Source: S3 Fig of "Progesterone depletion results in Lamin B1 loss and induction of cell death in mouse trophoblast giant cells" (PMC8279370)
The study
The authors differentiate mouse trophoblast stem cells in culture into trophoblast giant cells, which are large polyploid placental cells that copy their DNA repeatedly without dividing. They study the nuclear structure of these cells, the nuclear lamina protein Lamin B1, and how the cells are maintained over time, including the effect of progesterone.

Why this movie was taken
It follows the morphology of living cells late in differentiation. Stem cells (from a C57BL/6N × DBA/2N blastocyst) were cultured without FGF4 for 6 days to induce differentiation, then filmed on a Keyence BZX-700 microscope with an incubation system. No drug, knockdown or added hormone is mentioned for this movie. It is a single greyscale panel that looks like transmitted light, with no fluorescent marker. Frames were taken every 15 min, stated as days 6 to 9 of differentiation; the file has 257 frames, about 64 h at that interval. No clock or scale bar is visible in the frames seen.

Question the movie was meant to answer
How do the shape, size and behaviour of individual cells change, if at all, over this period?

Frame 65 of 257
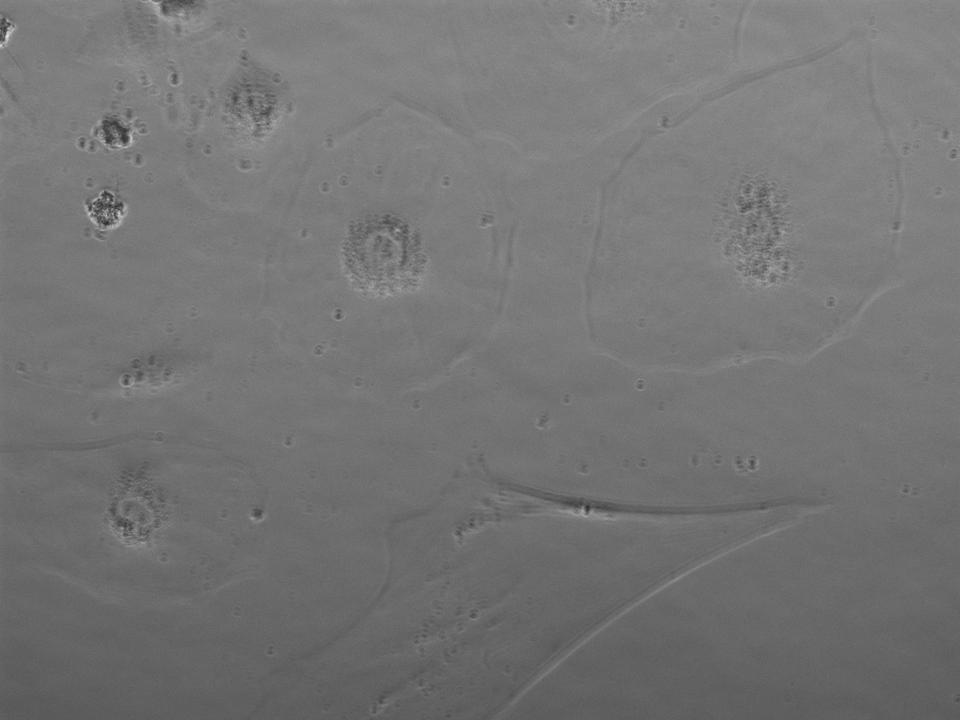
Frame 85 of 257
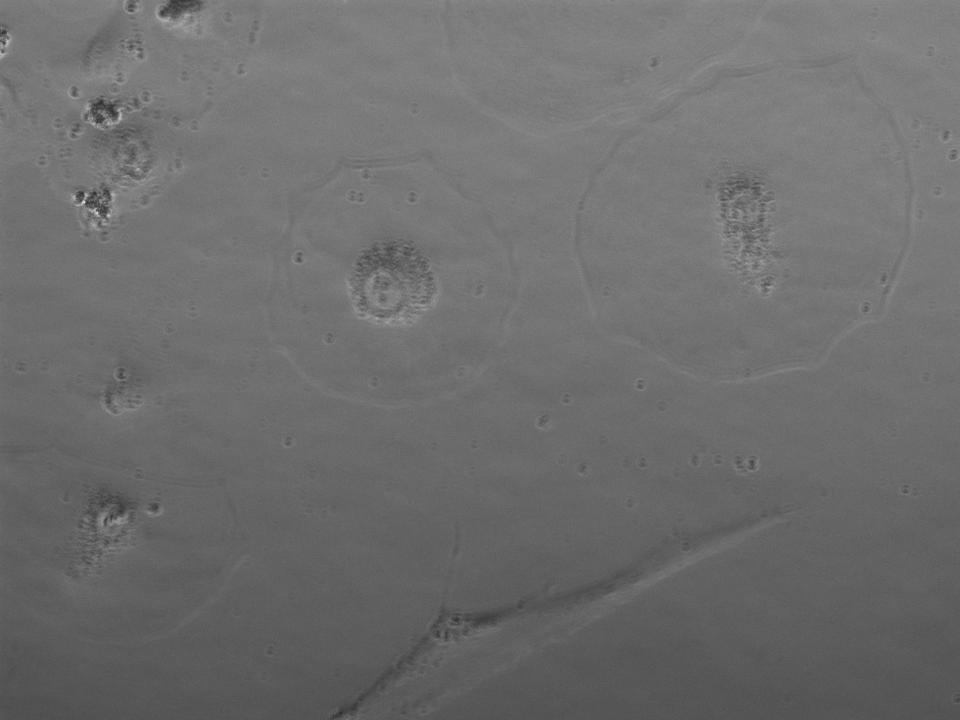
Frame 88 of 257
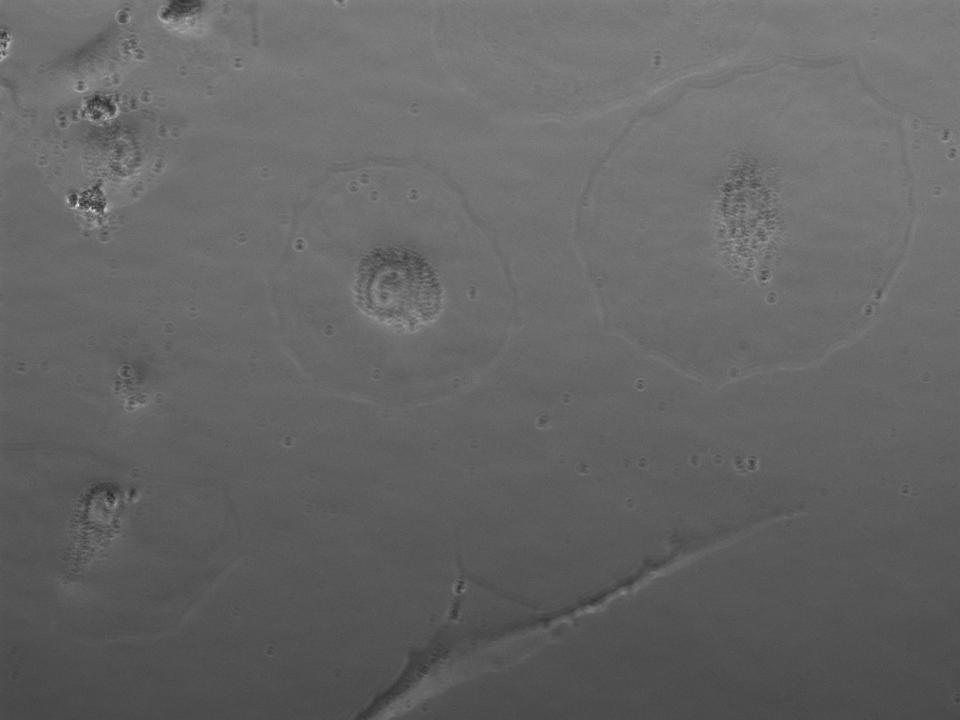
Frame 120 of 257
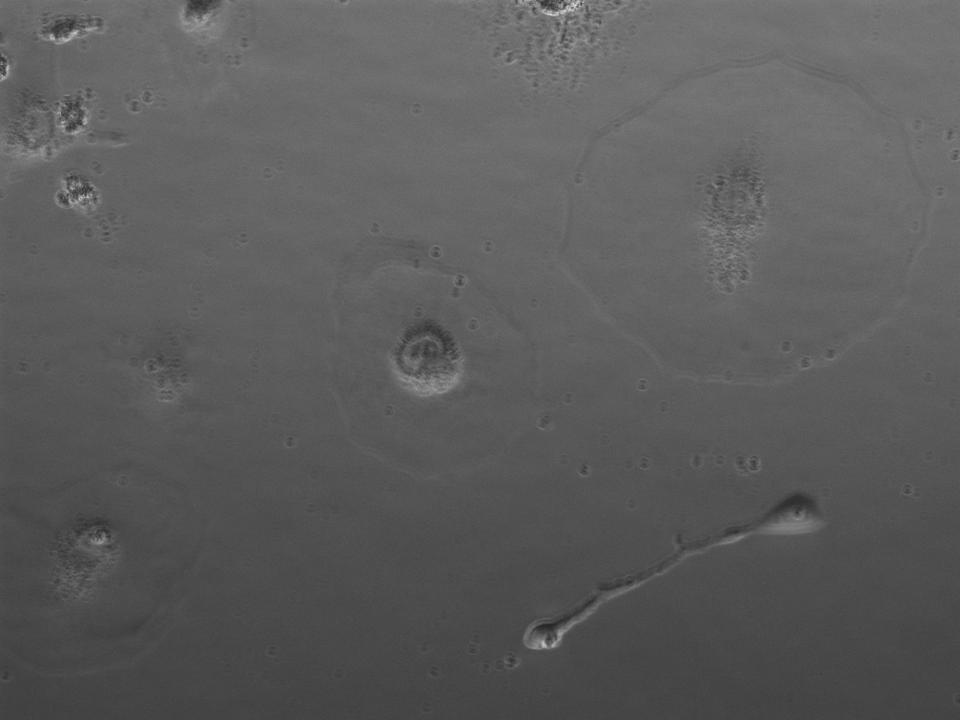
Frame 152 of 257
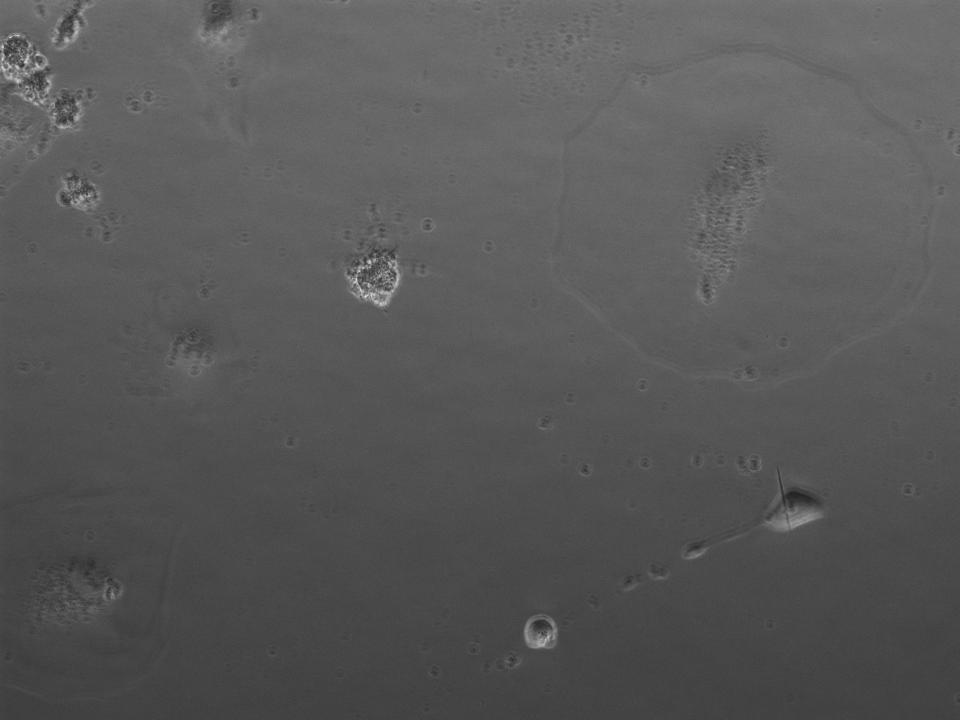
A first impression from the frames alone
The long axis of the granule mass appears to turn in one direction for about two days inside a nearly round cell. Seen: the granule arm first leans below and to one side of the nucleus (frames 65-85), becomes vertical (about 96-125), tilts the other way (132-161), becomes diagonal (169-216) and is nearly level by 257. Apart from the temporary packing around frame 184, each successive axis lies further round in the same clockwise sense as viewed, while the spread margin stays almost circular. The notes describe separate shapes, not a net rotation. Established: some cells on round adhesive areas show left-right biased swirling of their actin. Inference: a slow chiral cytoskeletal flow or rotation of the nucleus and microtubule array could carry the organelles round. This is one cell, and repeated stretching in new directions could look similar.

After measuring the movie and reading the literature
A giant placental cell's contents slowly turn clockwise
In one of three giant mouse placental cells that could be followed, the bar of granules around the nucleus turned about 85 degrees clockwise in two days, and most small particles near the cell edge crept the same way while debris on the dish beside it stayed still.

The tests that would show handedness or a motor cannot be run: there is one movie, no cytoskeletal label and no drug. What can be claimed concerns one of three giant cells.

That cell, at the right, loses its neighbours, becomes nearly circular and goes on spreading. Its perinuclear granules grow from a compact ring into a long bar, and the bar turns. Outlining it in every frame gives a net 85 degrees clockwise as displayed between frames 65 and 257, about 2 degrees per hour. The turn comes in three bouts with two pauses of several hours, after a slight start the other way. An unbiased wander would seldom reach this, with p between 0.004 and 0.06 depending on start and spacing.

Stretching in successive directions could turn a bar without anything circulating, and stretching does occur. But two groups of particles near different parts of the margin also go clockwise, by 75 and 125 degrees. The remaining faint rim texture does too when both groups are masked, though at only 0.5 degrees per hour. The same measurement recovers rotations that I added by hand. Outside the cell the rotation is zero, which excludes stage motion.

Several results go against a single smooth vortex. Of 86 moving tracks inside the cell, 63 are clockwise, 16 counter-clockwise and 7 radial. Most of the counter-moving ones lie at the bottom before frame 165, where particles converge; afterwards nearly all agree. The outline turns little, and I found no consistent rotation of the nuclear zone.

In the lower-left cell a bright inclusion went round about 290 degrees clockwise and then lost direction. In the central cell, particles moved both ways before it burst. So one cell is clear, one partial and one mixed; no bias can be claimed, and the image may be mirrored.

The net turn is seen. Circumferential carrying is the likeliest reading. Chirality and an actomyosin motor remain untested.

The source paper uses the movie for growth and explosive death and does not mention turning; the figures and supplement that I opened do not follow single living cells. The nearest opened paper shows isolated round Caco-2 cells circulating nucleus, cytoplasm and surface beads clockwise from above at about 50 degrees per hour, by dorsal actomyosin; swirling is also known on round islands. What is left as new is the cell type and the very slow, intermittent pace over two days; my trophoblast searches found no such report. Filming many isolated giant cells at known image orientation, with myosin and formin inhibitors, would settle it.

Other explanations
1. Radial stretching of the granule mass in successive directions. For: elongation rises from about 1.5 to 4, outward PIV component. Against: A, B and masked rim texture also go round. About 0.15 as main cause; it very likely contributes.
2. Unbiased wandering that happened to favour one direction. For: n=1, pauses, reverse movement, sign-flip p up to 0.064, mixed central cell. Against: A and B agree with the axis, and p is 0.004-0.038 from frame 65. This rivals chirality rather than the turn: about 0.6 that the direction is not handed.
3. Debris moved along the edge independently of the granules. For: convergence at the bottom before frame 165. Against: later nearly all tracks agree, and debris outside is still. 0.1.
4. Stage rotation, drift or focus. Against: outer ring 0.0 deg/h. Below 0.02.
5. Collapse before death. For: a neighbour bursts near frame 137 (a check and following frames). Against: this cell still spreads, mean radius 164 to 211 px. 0.03.

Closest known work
PMC12387757 (eLife 2025; opened, passages), nearest: singly isolated, circularly spread Caco-2 cells rotate nucleus, cytoplasm and dorsal beads clockwise seen from above, by dorsal concentric actomyosin. Same: isolated round cell whose contents and particles go round. Differs: carcinoma line, about 50 deg/h against about 2-3 deg/h here, 22 cells all one way, tested mechanism, nuclear rotation. It cites melanophores, fibroblasts and MDCK cells (originals not opened).
PMC6432717 (J Cell Sci 2019; opened, passages): chiral actin swirling with nuclear rotation on round islands, counter-clockwise in fibroblasts, clockwise in latrunculin-treated keratinocytes. Differs: micropatterns, overnight, no trophoblast.
PMC9922260 (abstract only) and PMC10942803 (abstract only): single-cell chirality in other cells. PMC3578927 (abstract opening only): trophoblast stem cell cytoskeleton, no rotation mentioned.
Left as new: a trophoblast giant cell, a very slow intermittent turn over two days, no handedness claim. Three trophoblast searches returned no such report.

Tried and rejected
My first claim that every moving in-cell track is clockwise did not survive a looser tracker (63 against 16) and is withdrawn. Seeded traces A and B were chosen from a kymograph; masking them lowered the rim rate to 0.5 deg/h but kept its sign. Nuclear rotation: inconsistent signs. Outline rotation 0.4-0.5 deg/h: noisy trace, no control of its own. Annulus 120-160 px near 0 in frames 100-150 (32% clockwise, 44% counter), and 80-125 px only 56% against 44% after frame 200. Patch drift registration unusable where cells entered the patch. Central cell: traces converge at the top, not counted as a repeat. Lower-left cell: after frame 211 the inclusion lies over the mass centre, so later angles are meaningless.

